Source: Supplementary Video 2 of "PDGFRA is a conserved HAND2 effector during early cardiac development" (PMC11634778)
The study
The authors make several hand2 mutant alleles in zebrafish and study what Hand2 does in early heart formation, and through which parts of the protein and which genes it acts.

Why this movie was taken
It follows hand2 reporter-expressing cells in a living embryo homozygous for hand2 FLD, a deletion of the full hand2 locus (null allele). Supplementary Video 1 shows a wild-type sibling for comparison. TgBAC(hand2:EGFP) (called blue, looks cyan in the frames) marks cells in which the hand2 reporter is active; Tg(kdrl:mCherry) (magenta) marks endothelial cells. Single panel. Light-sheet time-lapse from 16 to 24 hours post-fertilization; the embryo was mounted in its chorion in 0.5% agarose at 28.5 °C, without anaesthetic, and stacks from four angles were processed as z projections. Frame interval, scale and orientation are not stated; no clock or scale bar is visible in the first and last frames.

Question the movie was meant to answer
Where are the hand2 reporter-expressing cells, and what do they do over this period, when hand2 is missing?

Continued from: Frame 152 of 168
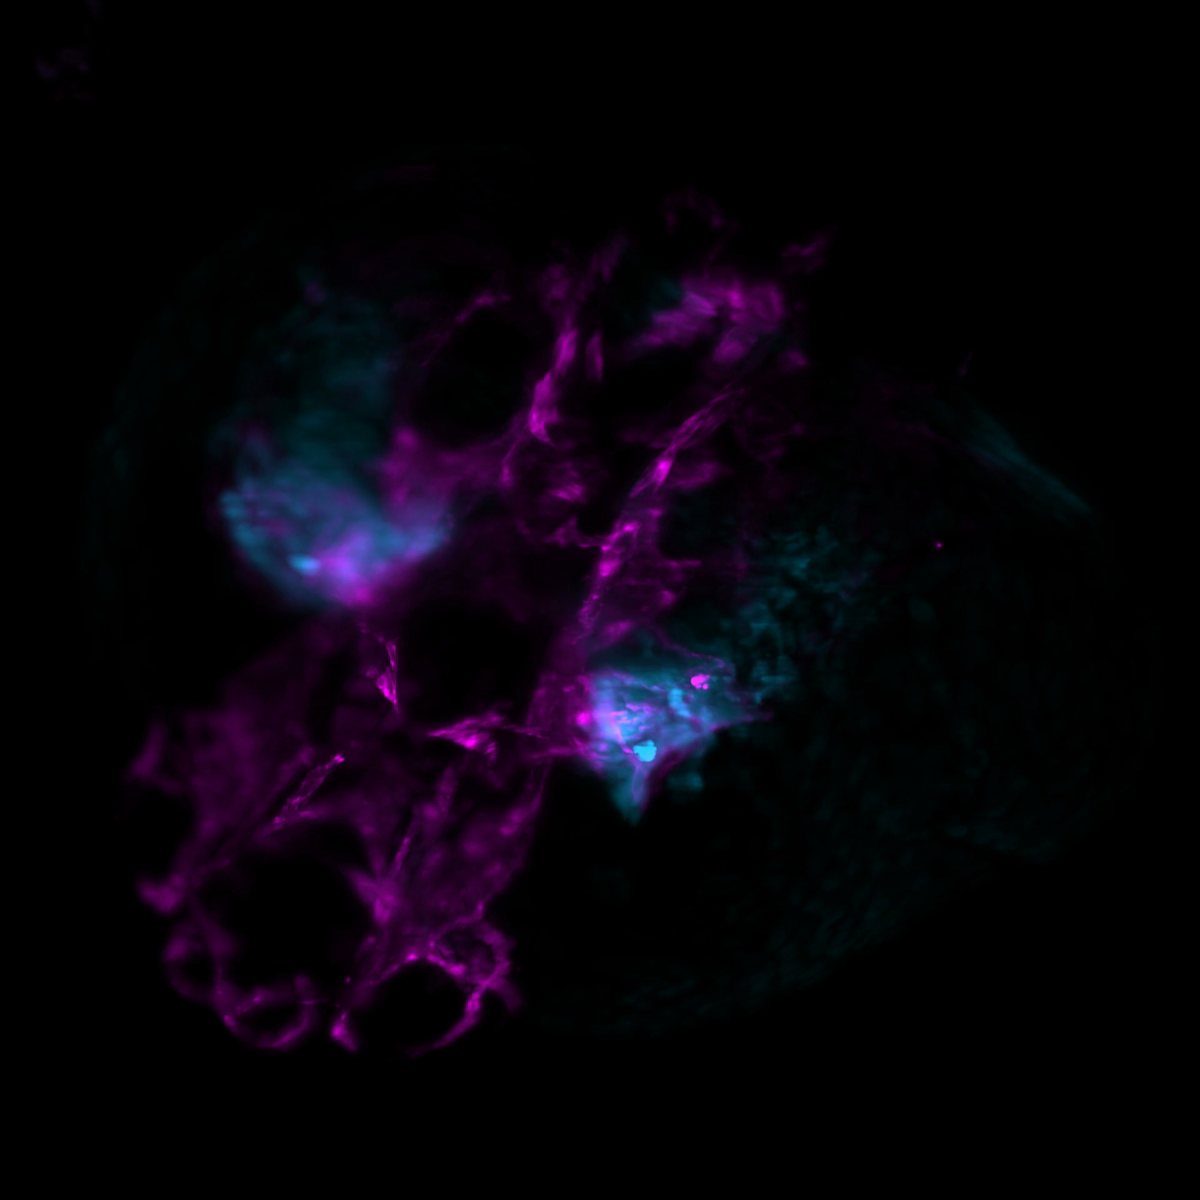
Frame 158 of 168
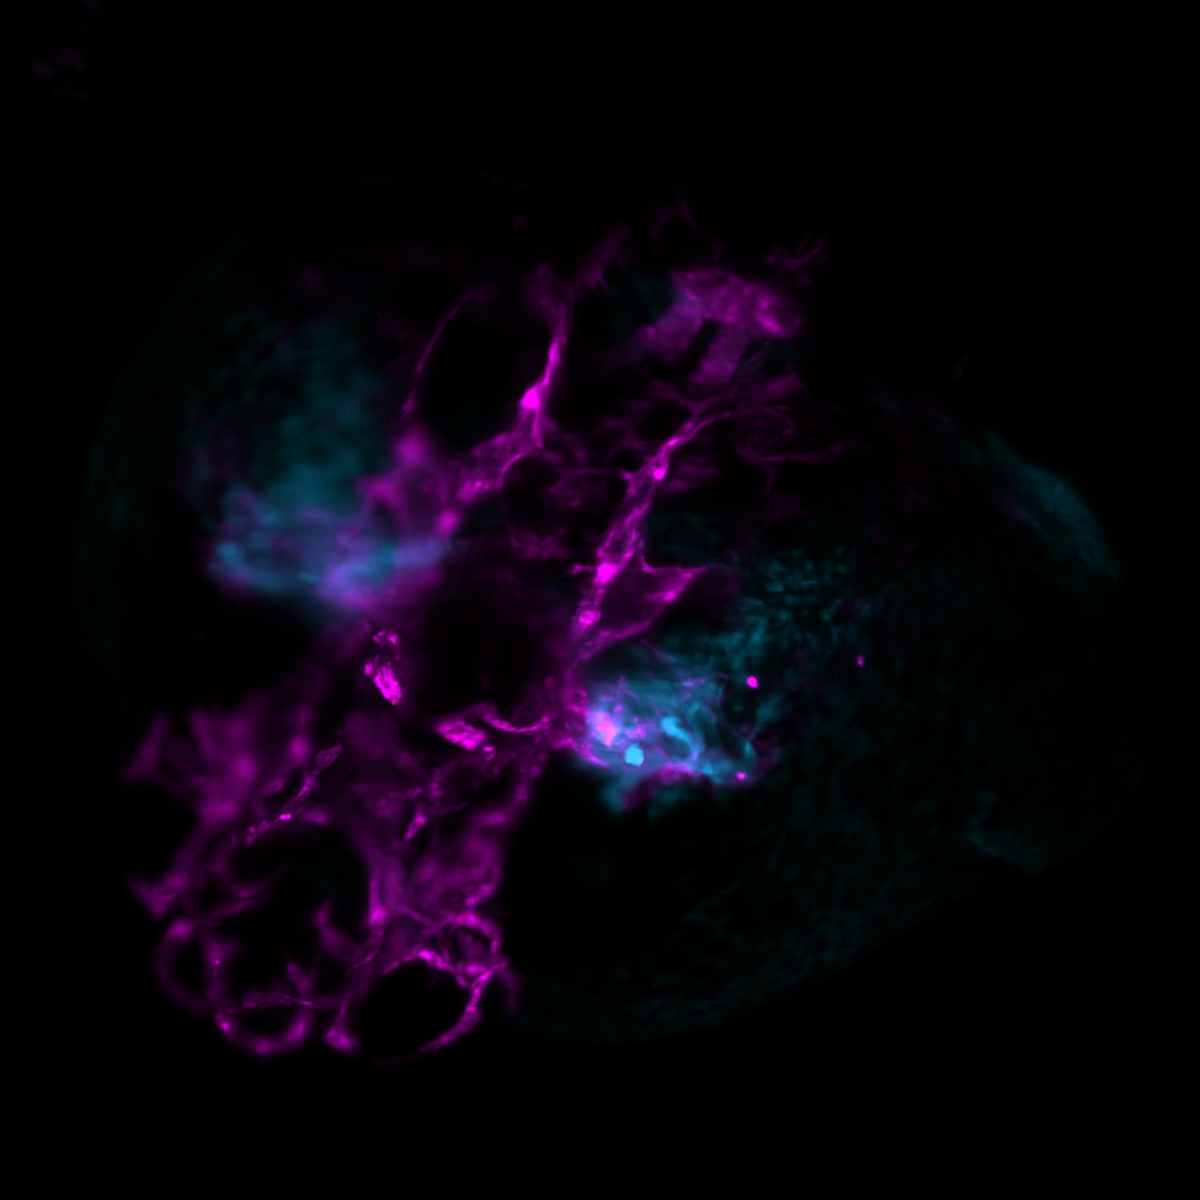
By about 22.5 hpf the heart fields of the hand2-null embryo remain unfused, while endothelial cells regroup beside the compact core. After the wedge loosened, kdrl-positive signal gathers within two or three frames into a compact patch over the core's inner edge. It is brightest near the middle of the interval and then persists at about its earlier size. The patch could be endocardial precursors held locally, though projection cannot exclude overlying vessel cells.

The core's pointed tail pulls in and its lower margin broadens, probably as cells retract and rearrange. The opposite field flattens and dims, perhaps through tilt or depth, without moving its inner edge toward the midline.

Both cords compact into brighter strands, and the triangular sheet sharpens between stretched corners. The opposite cord connects toward its own field, while the curved strand between the cords breaks into faint patches, so that near-contact was transient.

A kdrl-positive body leaves the core trailing a thin process, then rounds up among several shifting spots, further favouring motile myeloid cells.

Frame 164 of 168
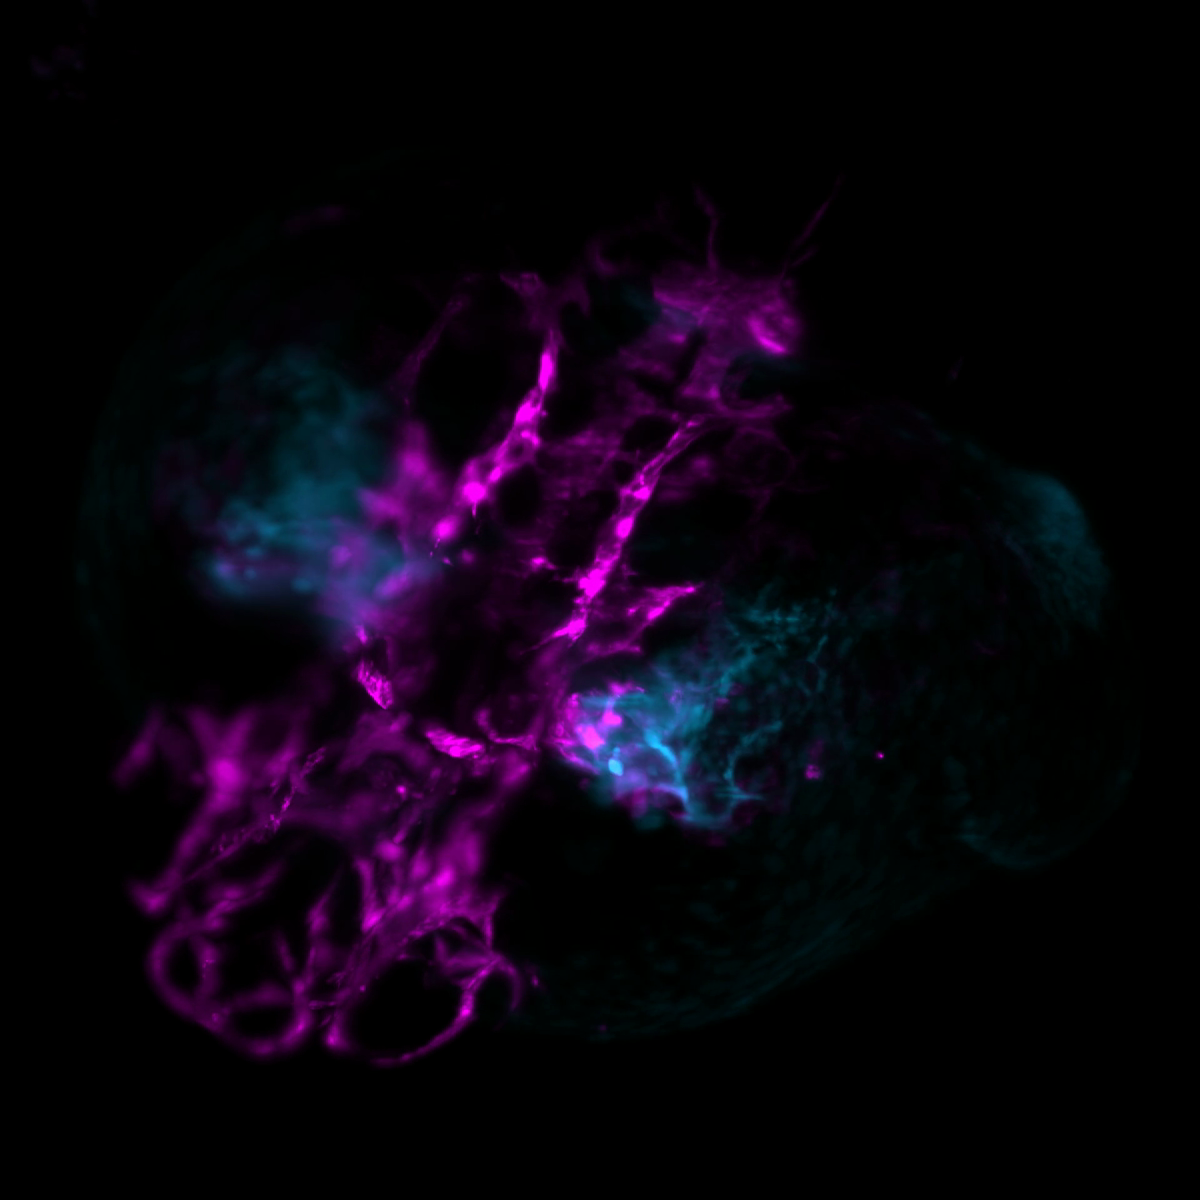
The hand2-null embryo gathers somewhat more endothelium at the compact core by about 23.4 hpf, while its heart fields stay unfused. Over about 50 minutes, the kdrl-positive patch on the core's inner edge grows unevenly, by about a fifth, and resolves into a cluster of several rounded bodies. This fits local accumulation of endocardial precursors beside unfused myocardium, though the cells' identities and depth remain unproven. The strand linking the cluster to the brighter cord fades, leaving the cord with a tapered tip, so cord and cluster may be separating into vessel and endocardium.

Within the core, one strongly EGFP-positive cell or cell group extends a long, forked process outward. This is the elongation seen in the EGFP-only replay, and it has no matching kdrl signal. The neighbouring lateral mesh opens further, so these cells move actively, but not toward the midline. The round EGFP spot shrinks but persists, perhaps a rounded cell changing shape.

Both cords become more compact and beaded, and the opposite cord's link toward its own field breaks into fragments, so that connection was short-lived.

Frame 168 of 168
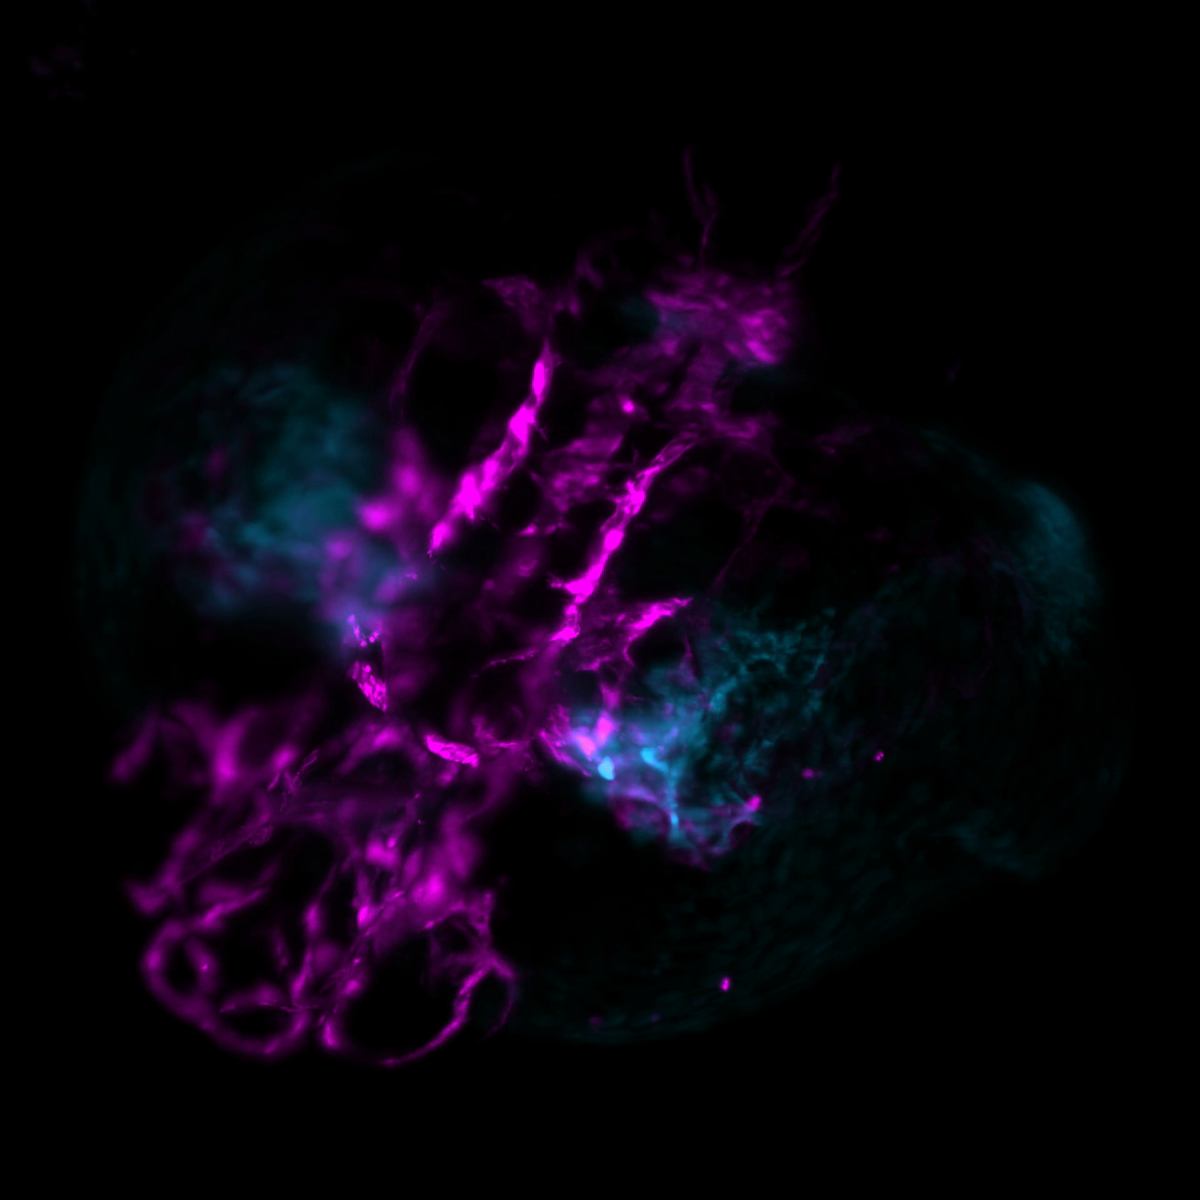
The hand2-null embryo reaches about 24 hpf with its heart fields still bilateral, at an age when wild type normally has a linear tube and the sibling movie shows one continuous reporter-positive mass. Over these last 35 minutes or so, neither field's inner edge advances, and no EGFP-positive tissue enters the gap.

At the compact core, the rounded kdrl-positive bodies first merge, then draw out into a strand that reaches the triangular sheet beside the brighter cord. My suggestion that cord and cluster were separating is therefore weaker: endothelial cells seem to reconnect them by another route, unless the strands only overlap in depth. The cord's lower tip also extends a thin process toward the midline, while the opposite cord's beads fuse into a smoother strand, probably as cells tighten contacts.

The forked EGFP-positive process loses its lateral branch and turns from an arc into a kinked rod, so protrusion continues without net medial movement. Reporter-expressing cells thus persist and stay motile without Hand2, and what fails is most likely their coordinated convergence, though the reporter alone cannot show how many are cardiac.

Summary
The heart-forming mesoderm of this hand2-null embryo switches on the hand2 reporter, but its two sides never unite. At 16 hpf (frame 1) two separate EGFP-positive bands flank the midline, about as far apart in the image as in the wild-type sibling. They broaden for about an hour, then stop closing, form compact cores with loosely meshed lateral cells, and remain bilateral at 24 hpf (frames 56 and 168). The movie plays EGFP, kdrl:mCherry and both together, each over 16–24 hpf, about nine minutes per frame.

In wild type, heart precursors move medially as epithelial sheets; the sibling's fields join by about 18 hpf, matching published fusion at 18–20 somites (PMC5298878). Here the cores drift apart while the cells keep protruding and rearranging, so coordinated convergence probably fails rather than motility itself. Lateral reporter-positive cells still appear across the yolk, as in the sibling, probably as mesothelial precursors.

Endothelium develops alongside. Broken cords at about 18 hpf (frame 70) become a branched head network by 21.7 hpf (frame 96) and compact, paired strands by 24 hpf. The cords may be lateral dorsal aortae, which normally stay paired at this age. The sibling builds a bright kdrl-positive band across the midline; here only a dim bridge and small patches appear, and some endothelium gathers beside one core.

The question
The movie answers most of the question. Hand2 reporter-expressing cells begin in two lateral bands (frame 1), persist and remain active, and are still on opposite sides near 20.8 hpf (frame 146) and 24 hpf (frame 168). Frames 53, 56 and 168 show the loosened lateral mesh, and frames 146–168 show no EGFP-positive tissue closing the gap beside the endothelium. Hand2 is therefore not needed for reporter activation, early medial broadening or persistence of these cells as a population, but is needed for the two sides to meet.

The movie does not show how many are cardiac, or which step of convergence fails. The reporter is two- to threefold dimmer than in the sibling, which could mean fewer cells, weaker expression or different settings. It shows one embryo of each genotype, with drift and projection.

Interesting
First, lateral EGFP-positive cells form a branched, changing network (frames 53–56, 146–168). They could have lost epithelial cohesion, or be mesothelial precursors, which normally spread in a mesh over the yolk and are disorganised in hand2 mutants (PMC8967825). The sibling's margin also frays, but less. The network is clear; its cause is uncertain. Matched wild-type tracking, aPKC and ZO-1 staining, and mesothelial markers would separate these, and lowering fibronectin could test whether excess matrix contributes.

Second, kdrl-positive cells loosen from one core, regroup at its inner edge, then form a strand (frames 146–168), while the midline band seen in the sibling is missing. They could be endocardial precursors retained by unfused myocardium. I am moderately sure of the local accumulation, but unsure of identity or depth. Single-plane imaging with nfatc1 and myl7 reporters, plus photoconversion, would test this.

Third, isolated round kdrl-positive bodies shift within minutes, and one trails a process before rounding up (frames 104–112, 152–158). Early myeloid cells carrying mCherry seem likely, though fragments remain possible. A spi1b or mpeg1 reporter, faster imaging and spi1b knockdown would test this.

